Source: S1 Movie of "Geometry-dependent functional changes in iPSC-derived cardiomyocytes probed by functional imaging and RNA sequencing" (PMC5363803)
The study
The authors grow cardiomyocytes derived from human induced pluripotent stem cells (iCell) on fibronectin islands of different sizes and shapes, printed on soft, otherwise cell-repellent polyacrylamide, and use optical voltage and calcium recordings and RNA sequencing to ask whether island geometry affects the cells' function.

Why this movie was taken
It is an example voltage recording of many separate square islands, nominally 250 µm on a side, in one field. Cells carry the lentiviral CaViar reporter (QuasAr2 fused to GCaMP6f); only the QuasAr2 channel is shown, in greyscale, excited with red light. QuasAr2 brightens when the membrane depolarises. The paper notes that some bright fluorescent aggregates do not respond to voltage. Wide-field imaging, 2x objective, 37°C, about 14 days after plating; no pacing is described. The recorded field is about 1.2 x 3.3 mm. No clock or scale bar is printed. The paper gives 500 Hz for voltage imaging, but also 5000 frames in 20 s, so frame timing is uncertain; many frames in the file are repeats.

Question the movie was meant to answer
Does membrane voltage change over time in each island, and how does the timing compare between islands?

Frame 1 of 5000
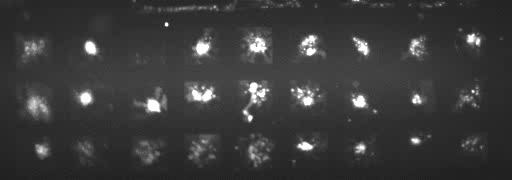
Each island is a small, separate piece of heart muscle: human iPSC-derived cardiomyocytes holding onto a fibronectin square, with cell-repellent gel between neighbours. Cardiomyocytes of this type usually beat unpaced, because weak inward-rectifier K⁺ current lets the membrane drift to threshold. Na⁺ channels then drive the upstroke, L-type Ca²⁺ channels hold the plateau and trigger contraction, and K⁺ channels repolarise the cell. Gap junctions normally spread each action potential through connected cells within milliseconds, so an island should fire as a unit, while the bare gaps should leave each island to its own pacemaker. QuasAr2, brightening on depolarisation, will test this.

The cells have colonised their squares unevenly. Some islands hold a dim, spread layer reaching straight fibronectin edges, others have compact clumps, and one in the top row is almost empty. In one middle-row island, a strand links the main mass to two bright bodies, probably cells or debris pulled out of the layer.

One frame cannot show which islands are depolarised: resting brightness also reflects expression, cell thickness and voltage-insensitive aggregates, which probably account for many of the intense spots. The dimmer, spread membrane may therefore report voltage more faithfully than the brightest clumps.

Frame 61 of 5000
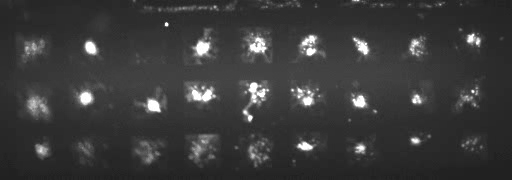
Individual islands are changing voltage without their neighbours, as expected if each has its own pacemaker. The top-row and bottom-row fourth islands both depolarise between about frames 37 and 46: QuasAr2 jumps across their spread layers, most clearly along the bottom island's top edge and the top island's lower fibronectin edge, and is still high at the end. The middle-row fourth island, lying directly between them, has not fired, so their shared timing is probably chance. Thin cells around the middle-row second clump fire in the same window. Meanwhile the middle-row first layer and the thin arms of the middle-row third dim steadily, probably because both began depolarised and are now repolarising.

Inward Na⁺ and Ca²⁺ currents probably drive these rises, with L-type current sustaining the plateau. The interval, roughly 0.12–0.24 s given the uncertain timing, could be shorter than one action potential, so it does not give beat rates.

The brightest clumps barely change, consistent with voltage-insensitive aggregates, though saturation could hide a response. The clump outlines also stay put, so brightening by contraction is a less likely explanation.

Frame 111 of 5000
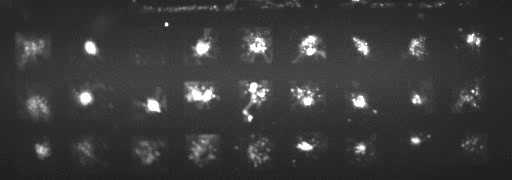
More islands fire at their own times, strengthening the case for independent pacemakers. The middle-row fourth island depolarises between frames 64 and 73: QuasAr2 brightens within about nine frames across the spread cells around its clumps, revealing the fibronectin edge. The signal then slopes down only slowly. A fast rise followed by a slow decline fits an action potential: probably a Na⁺ (and Ca²⁺) upstroke, then a sloping plateau where L-type Ca²⁺ current nearly balances K⁺ efflux. The plateau has already lasted some 40 frames, roughly 0.08–0.16 s, and about four fifths of the rise remains.

The arms of the top-row sixth island brighten in the same nine-frame window, although other islands lie between the two, so this match is probably chance. The top-row first island fires only late, near frame 104, when signal fills out to its square edges. Each layer appears to depolarise as a whole, consistent with gap-junction coupling inside islands but not across bare gel.

Meanwhile, the top-row fourth island's thin lower layer fades, probably repolarising, while its neighbour directly below stays depolarised.

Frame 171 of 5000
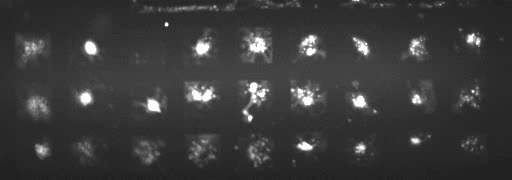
Two more islands fire almost together: the top-row fifth and the middle-row sixth both depolarise within the same nine-frame window, between frames 136 and 145 (roughly 18–36 ms). QuasAr2 brightens across their thin layers out to the fibronectin edges. The sixth holds its level to the end, a sustained plateau, but the fifth has lost about a third of its rise by then, so its action potential is shorter. The match in timing need not mean coupling. These diagonal neighbours lie across bare gel, and the islands beside them do not rise in that window, so coincidence is likelier; repeated beats would test this.

The top-row eighth island's lower-left arm brightens slightly earlier. Near frames 157–163 the middle-row seventh and eighth islands follow, as does the membrane around the top-row second clump, extending the staggered order and showing that even this compact island holds excitable cells.

Meanwhile, the arms of the top-row sixth island, which rose in the last interval, fade gradually, giving a rise and a fall in one island. The slower fall fits K⁺ efflux, probably through hERG-type channels, overtaking declining Ca²⁺ current. Photobleaching would not dim these arms while other layers brighten.

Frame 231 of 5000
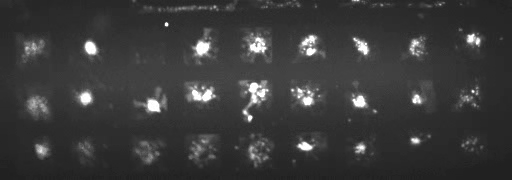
Some islands are now depolarising again, so they fire repeatedly, each probably on its own pacemaker. The bottom-row third and top-row seventh islands, which fired near frames 31–33, fire again near 180–189. The top-row fourth island's thin layer, which rose and fell earlier, returns near frame 212, about 171 frames (0.34–0.68 s) after its first upstroke. The upper corners of the middle-row fifth island depolarise between 199 and 208. Onsets are spread across the interval, again arguing against spread across the gel.

For a second beat, K⁺ efflux must have repolarised the membrane enough for Na⁺ or Ca²⁺ channels to recover; drift to threshold then probably reopened them.

The bottom-row sixth island's layer also brightens, near 202, then the arms of the middle-row third, showing that this compact clump has excitable cells around it.

The arms of the top-row sixth island stay dim throughout, so its membrane is still between beats. Meanwhile, the top-row fifth and middle-row sixth layers fade gradually, probably repolarising. The fifth returns to its resting level first, so their action potentials differ in length. Their next upstrokes will be a better test of coupling.

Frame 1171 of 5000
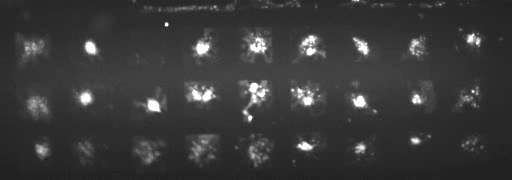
Islands are still beating on their own schedules after 940 frames (about 1.9–3.8 s), with no sign that the field has fallen into a common rhythm. Each keeps its own cycle: about 140 frames in the bottom-row third island, 174 in the top-row fifth, 245 in the middle-row fourth and near 430 in the bottom-row ninth. The middle-row fourth island shows a nearly complete action potential. QuasAr2 jumps across its spread layer between frames 1045 and 1054, slopes down slowly to about 1117, then falls to its resting level by 1171. The plateau probably lasts while L-type Ca²⁺ current opposes K⁺ efflux, until rapid delayed-rectifier K⁺ current wins.

Its neighbours fire out of step. The top-row fifth layer creeps brighter before jumping between 1009 and 1018, probably diastolic drift to threshold, and is back at rest by about 1085. The upper corners of the middle-row fifth island brighten between 1099 and 1108, about 57 frames (0.11–0.23 s) after the fourth. In connected cardiomyocyte sheets, a wave would cross such a short gap within milliseconds, so separate pacemakers remain likelier.

Clump positions and the strand do not move, suggesting stable attachment, while resting brightness has sagged by a few percent, probably slow bleaching.

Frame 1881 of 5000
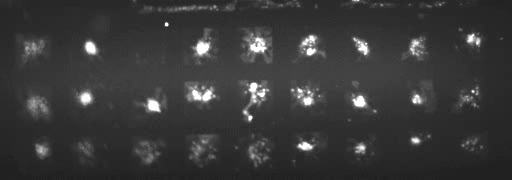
The islands keep beating independently, and their firing order has now changed. The middle-row fifth island's upper corners brighten between frames 1709 and 1737, ahead of its fourth neighbour, whose spread layer depolarises between 1737 and 1766. Around frame 1100 the fourth led. A reversed order is hard to explain by one island driving the other, but expected if two pacemakers run at slightly different rates and drift in phase.

The top-row fourth and fifth islands make the same point: both depolarise within 1651–1680 and again within 1823–1852, yet early in the movie the fourth was repolarised when the fifth fired. They have probably drifted into step, though weak mechanical or chemical interaction cannot be excluded.

Their repeats give a cycle of roughly 170 frames, about 0.34–0.69 s. The middle-row fourth island stays depolarised to 1823, then declines by 1881, much like its earlier action potential, so its channels still recover between beats.

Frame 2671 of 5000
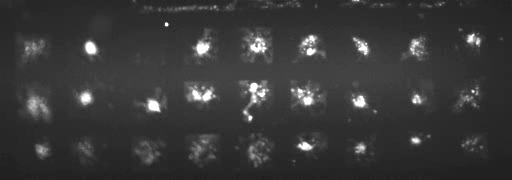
The neighbouring islands have drifted apart again, which supports independent pacemakers and weakens the idea of lasting interaction across the gel. The top-row fourth and fifth islands, nearly synchronous around frames 1651 to 1852, now fire separately: the fourth's thin layer depolarises near 2462, the fifth's near 2525. The fourth has repolarised by about 2540 and fires again near 2615, by which time the fifth is at rest.

Below them, the middle-row fourth island fires near 2471 and the fifth near 2581, when the fourth has almost repolarised. The fifth lags by about 110 frames (0.22–0.44 s), although it led near frame 1737. Their cycles differ, about 236 and 288 frames, which alone would make the order slip. The underlying cause is probably a small difference in diastolic depolarisation rate, set by each island's mix of K⁺, pacemaker and Ca²⁺ currents.

Pacemaking also falters in places. The bottom-row fourth island fires near 1776 but not again until 2228, against its usual 340 or so frames; its membrane signal stays flat meanwhile, so its drift to threshold was probably delayed. The bottom-row third island beats faster, every 116 frames or so, with smaller, briefer voltage swings than at the start, perhaps because its channels recover less between beats. Clumps stay in place, so attachment appears preserved.

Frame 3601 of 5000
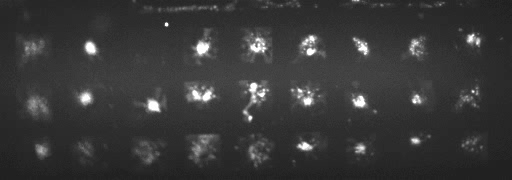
The islands are still beating unpaced and out of step, so their pacemakers have not synchronised late in the recording. The middle-row fourth island depolarises near frame 3398 and the top-row fourth near 3406. The arms of the top-row sixth follow near 3480, and the top-row fifth layer near 3506. The top-row fourth and fifth, once nearly synchronous, are now about 100 frames (0.2–0.4 s) apart, well over half a cycle. This shifting lag fits drift between uncoupled pacemakers better than conduction, which should give a short, steady delay.

The middle-row fourth island's plateau slopes to about 3466 and its membrane is repolarised by 3530, close to its action potential near frame 1050. The Ca²⁺ and K⁺ currents that shape it are therefore probably little changed. Rates do shift in some islands: the top-row second shortens its cycle from about 258 frames early in the movie to about 220, whereas the bottom-row fifth stays near 220.

The bottom-row third island goes further. It now beats about every 100 frames, and its voltage swings have fallen to little over half their early size while the bottom-row fifth's are nearly unchanged. Uniform bleaching would not do that, so this layer is probably losing excitability or its cells are losing step. Clumps and strand stay in place.

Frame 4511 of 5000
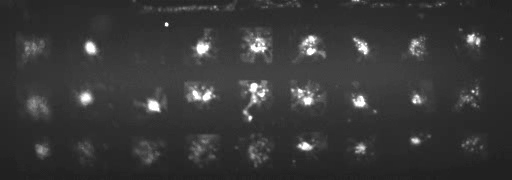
Most islands still beat unpaced and out of step near the end, and a rate difference is visible directly. The top-row fifth island's layer depolarises near frame 4334, is back at rest by about 4393, and depolarises again near 4478, a cycle of 144 frames (0.29–0.58 s), shorter than its earlier 170 or so. The middle-row fourth fires near 4083 and 4315, a cycle of 232 frames, and has not fired again by 4511. Unequal intrinsic rates, probably from different diastolic currents, would explain the drifting phase without signalling across the gel.

The middle-row fifth island's upper corners brighten only between 4438 and 4447, after the fourth has repolarised. This lag of about 127 frames (0.25–0.51 s) is far too long for ordinary conduction over such a short gap.

The fourth's fast rise, sloping plateau and return to rest by about 4430 resemble its earlier beats, so its ionic currents are probably stable. The bottom-row third island is failing instead: its swings, now about every 90 frames, shrink until the last clear ones near 4350. Incomplete Na⁺ or Ca²⁺ channel recovery, Ca²⁺ overload or light damage could each do this. Its neighbours go on firing, so the fault stays within that island.

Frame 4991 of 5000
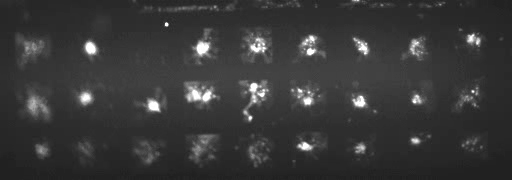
Most islands end the recording still beating on independent pacemakers, and one pair separates within a single beat. The middle-row fourth and top-row fifth layers depolarise near frames 4766 and 4784, 18 frames (0.04–0.07 s) apart, with the fourth ahead. The fifth fires again near 4928 but the fourth only near 4983, now 55 frames (0.11–0.22 s) behind. Their cycles are 144 and 217 frames. Reversing order in one beat fits unequal diastolic depolarisation rates better than one island driving the other, although beat-to-beat variation could contribute.

The middle-row fifth's upper corners depolarise between 4897 and 4906, while its fourth neighbour is repolarised, so the gap still blocks conduction.

The middle-row fourth's upstroke, sloping plateau and return to rest by about 4880 resemble its earlier beats. Its Na⁺, Ca²⁺ and K⁺ channels probably still recover fully each cycle, and the unmoved clumps and strand suggest stable attachment. The bottom-row third island no longer shows a clear rhythm, while the islands on either side continue. Its cells have probably stopped firing together, although swings too small to detect, or cells firing out of step, would look the same.

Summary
Each occupied island behaves as a small heart tissue with its own pacemaker. Diastolic drift probably reaches threshold: a slow ramp before the upstroke is visible in several islands, such as the top-row fourth and fifth and the bottom-row fourth. Na⁺ and Ca²⁺ currents then depolarise the layer, L-type Ca²⁺ current probably sustains a sloping plateau, and K⁺ efflux repolarises it. Opposite edges of several spread islands rise together within a frame or two, fitting gap-junction coupling inside islands, while bare gel separates neighbours. All 26 occupied islands fire repeatedly and unpaced, over 5000 frames (10–20 s at 2–4 ms per frame).

The kymograph follows every beat of the middle-row first island: it starts depolarised, then makes 15 abrupt upstrokes about 335 frames apart (0.67–1.34 s), none missed. Typical cycles elsewhere run from about 158 frames in the top-row seventh (0.32–0.63 s) to 448 in the bottom-row ninth (0.9–1.8 s). Clumps do not move and resting brightness sags by about 3–16%, probably bleaching. Most islands keep about four fifths or more of their voltage signal. The exception is the bottom-row third, whose swings quicken, shrink and lose any clear rhythm after about frame 4400.

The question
Answered for order and relative rate. Membrane voltage rises and falls repeatedly in every island except the nearly empty top-row third, including in the cells around both second-column clumps, although the saturated clump cores cannot be read. Timing differs between islands. The middle-row fourth leads the fifth near frames 1048–1105, the fifth leads near 1715–1761, and the fourth again near 2471–2581. The top-row fifth and middle-row fourth fire 18 frames apart near 4766–4784 but 55 apart, in reversed order, one beat later. Adjacent islands are no more phase-locked than distant ones. Some pairs, such as the bottom-row first and second, keep nearly constant lags for many beats, but so do widely separated pairs of similar rate. This argues against conduction across the gel. Uncertain frame timing leaves absolute rates open twofold.

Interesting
1. Nominally identical squares beat at rates spanning nearly threefold, and slower islands have longer action potentials (time to half repolarisation 37–144 frames; rank correlation with cycle length about 0.8). They may differ in pacemaker current, inward-rectifier K⁺ current or cell subtype; in denser hiPSC cultures Kir2.1 is higher and spontaneous activity lower (PMC7789971). I am confident of the difference, not the cause. Test: pace all islands at one rate to separate rate effects from intrinsic ones, apply ivabradine, then stain for subtype markers.

2. Cells fill equal squares very differently, and islands with larger very bright clumps tend to beat faster (rank correlation with cycle length about −0.66). Rows also differ in rate, and illumination could inflate clump brightness, so this is only suggestive. Test: count nuclei, measure coverage and thickness, and compare with voltage traces; reduce contraction with blebbistatin during culture.

3. The bottom-row third island's cycle shortens from about 146 to 90 frames while its swings fade towards the noise level. In the companion calcium movie (S2), which shows the same array, this island has no regular transients although the other occupied islands do. Progressive channel inactivation, Ca²⁺ overload or light damage could explain it; I am confident of the fading, not the cause. Some other islands also quicken without failing, such as the top-row second and middle-row fifth and sixth (15–20%), while others hold steady. Test: record voltage and calcium together at several light intensities, with temperature monitored and frame times verified, then see whether a dark rest restores the beat.

